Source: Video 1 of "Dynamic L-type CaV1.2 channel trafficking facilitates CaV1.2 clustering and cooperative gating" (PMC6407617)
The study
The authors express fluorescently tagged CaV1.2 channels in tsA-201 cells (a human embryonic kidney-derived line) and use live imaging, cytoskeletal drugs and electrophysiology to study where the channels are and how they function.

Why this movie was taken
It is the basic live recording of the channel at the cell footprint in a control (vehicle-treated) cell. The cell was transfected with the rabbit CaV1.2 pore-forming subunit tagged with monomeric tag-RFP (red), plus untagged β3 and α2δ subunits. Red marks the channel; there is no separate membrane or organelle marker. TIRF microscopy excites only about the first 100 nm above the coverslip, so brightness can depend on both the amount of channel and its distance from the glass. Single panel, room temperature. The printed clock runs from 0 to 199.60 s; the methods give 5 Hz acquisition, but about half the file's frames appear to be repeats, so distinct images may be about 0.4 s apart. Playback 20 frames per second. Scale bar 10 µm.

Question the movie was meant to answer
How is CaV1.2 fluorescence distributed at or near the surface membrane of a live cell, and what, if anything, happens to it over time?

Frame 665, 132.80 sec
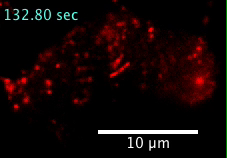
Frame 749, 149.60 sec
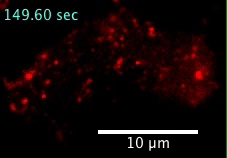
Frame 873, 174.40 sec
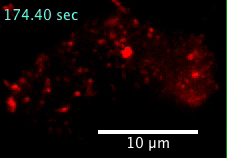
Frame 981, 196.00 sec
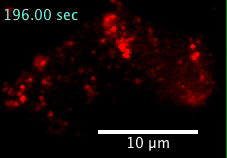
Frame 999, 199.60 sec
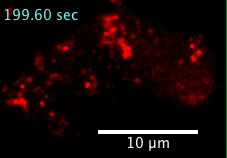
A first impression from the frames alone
A lobe spot spreads sideways into the haze with little loss of total signal: the one good candidate for surface insertion. Seen: between 181.6 and 184.0 s the spot's peak falls to about a third while its signal widens from about 0.7 to 1.1 µm radius with little loss of total. It has merged into the haze by 186 s. All other losses I followed dimmed in place, moved off or kept their shape. Inference: this is what channels from a fusing compartment would do when diffusing in a flat membrane. The widening gives a crude spread of order 0.1 µm²/s or a little less, plausible for a membrane protein. If real, a compartment that sat near the glass delivered its CaV1.2 within about 2-3 s into the only area that already looks diffuse. Breakup into vesicles below resolution, or a defocusing compartment, remain possible.

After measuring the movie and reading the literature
Channel spot blurs while sliding; insertion unproven
In one cell, one bright cluster of calcium-channel label blurred out within about two seconds without obvious loss of light, but its centre slid about a micrometre as it did so, and a blurred blob in another movie did the reverse and sharpened, so this single event cannot be taken as channels spreading into the cell surface.

What cannot be tested comes first. The movie has one colour, one focal plane and no surface tag, and this is one event in one cell. Cause is inferred throughout.

The blur is real. The main spot of the hazy lobe is compact up to frame 907, turns soft between 909 and 911, and merges with the haze after about 923, while neighbouring spots stay sharp. Gaussian sigma doubles from 0.29 to 0.59 µm by 917. Signal looks conserved for about three seconds with the nearest baselines, but drifts upward with later ones and cannot be fitted with earlier ones. About 30% of the spot's peak signal had already gone before the blur.

The firmest new fact is movement. As it widens, the patch slides about 1 µm with 4 of 4 usable baselines, and a spread pinned to the original site fits worse in 7 of 7 images. A reference spot and the lobe outline hold still. Cargo released by fusion is modelled as spreading from a fixed point. The main lobe spot had moved the same way earlier, and a spot had come back along that line. In Video 11 one moving broad blob sharpens into a compact spot, the reverse of the event, which membrane diffusion cannot do. This shows that a broad blob need not be spread membrane cargo; it does not show what happened here.

Evidence against my lean deserves equal weight. Two other departures that I fitted, the same spot's earlier move and one in Video 12, faded without widening. Haze did not follow spot brightness. A rising object should dim in ideal evanescent light. I first counted the later loss of light from the lobe against fusion, but similar falls are common in that region, so I no longer rely on it. No separate pieces were resolved, although Video 14 shows that real splitting can be seen.

I therefore rank a compartment leaving the glass (42%), unresolved breakup (30%) and surface fusion (20%), and call the interpretation undecided. Of four other movies opened, none showed a fixed-site spread, but only Video 11 was screened throughout.

The source paper neither reports nor plots the event. Its figure of this cell covers the first 12 s, its TIRF event plots show intensity, not width, and it states that full fusion and collapse were never observed. Such spreading is documented for other cargo. What remains new is a single unproven candidate. A pH-sensitive surface tag or paired wide-field imaging would decide it.

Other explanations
1. Breakup into unresolved vesicles or tubules moving along a path, about 30%. For: spread elongated along the drift (5.1 x 3.8 px at 911, 7.7 x 5.7 at 917); the paper reports such breakup (Fig. S7 and S9 legends), and Video 14 shows a large spot splitting. Against: in Video 14 pieces are resolved; here none is, and residuals near the centre are no larger than in the haze at 915-921. 
2. Fusion with the surface and lateral diffusion, about 20%. For: squared width rises, volume kept for 2-3 s, plausible D, signal brightened by about half beforehand, and 2 of 2 other departures fitted did not blur. Against: moving centre, stepwise onset, 30% loss before the spread. 
Later loss of light is weak evidence: simulated diffusion at D=0.05 keeps 0.89 of the light within 2 µm after 6.4 s, while the lobe circle fell by about the spot's content (76.9k at 907 to 68.9k at 939), but the 907-to-937 fall is only at the 17th percentile of all six-second changes in that circle, and the lobe keeps declining to the end. 
3. Fusion with an internal membrane, or another cause, about 6%. Untestable. 
4. Decode or display artefact alone, about 2%; neighbours stay sharp.

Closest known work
PMC6407617 (source, opened): same cells; kiss-and-run/linger, homotypic fusion, fission; denies full-collapse events. Nearest for the favoured readings: leaving and breakup are reported there, width change is not. 
PMC5525284 (opened in part): nearest for the fusion reading; transmembrane cargo (TfR, Langerin) spreading after vesicle fusion in TIRF, fitted for diffusion and release rate over 3,147 and 4,223 events. Same signature; different cargo, fixed release point. What is left as new is only one unproven CaV1.2 candidate. 
PMC8197997 (opened in part): review; tagged CaVβ2 TIRF in cardiomyocytes shows insertion and removal, often of whole clusters; no width analysis in passages read. 
PMC6135870 (opened in part): CaV1.2 insertion and recycling by pulse labelling over minutes; no single fusion events in passages read. 
PMC4217495 (search abstract only): single-step and persistent receptor fusion in neurons.

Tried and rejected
Clipping, repeated frames, drift and global defocus as full explanations. Bleaching: the rest of the cell brightened. 
Loss of light after 921 as proof against fusion: withdrawn, it is within ordinary fluctuation. 
Automatic spread search, forward and time-reversed: V1 lobe 2 of 12 versus 1 of 10 detections above 70% retention; V11 5 of 57 versus 2 of 84. The event itself scored 0.52-0.60 and did not pass, so the screen lacks power for such events; slightly more forward hits than reversed goes, if anything, with the fusion side, but detections are not independent. 
Haze-spot coupling: null. Broad-blob screen dominated by the crowded left edge. Early lobe patches showed no clean spread. Video 11 frames 1021-1041 too crowded to fit. Video 12 second spot: fits at 287-293 and 353-359 are broad (sigma 3.1-4.1 px) at near-saturated amplitude and are not interpreted.

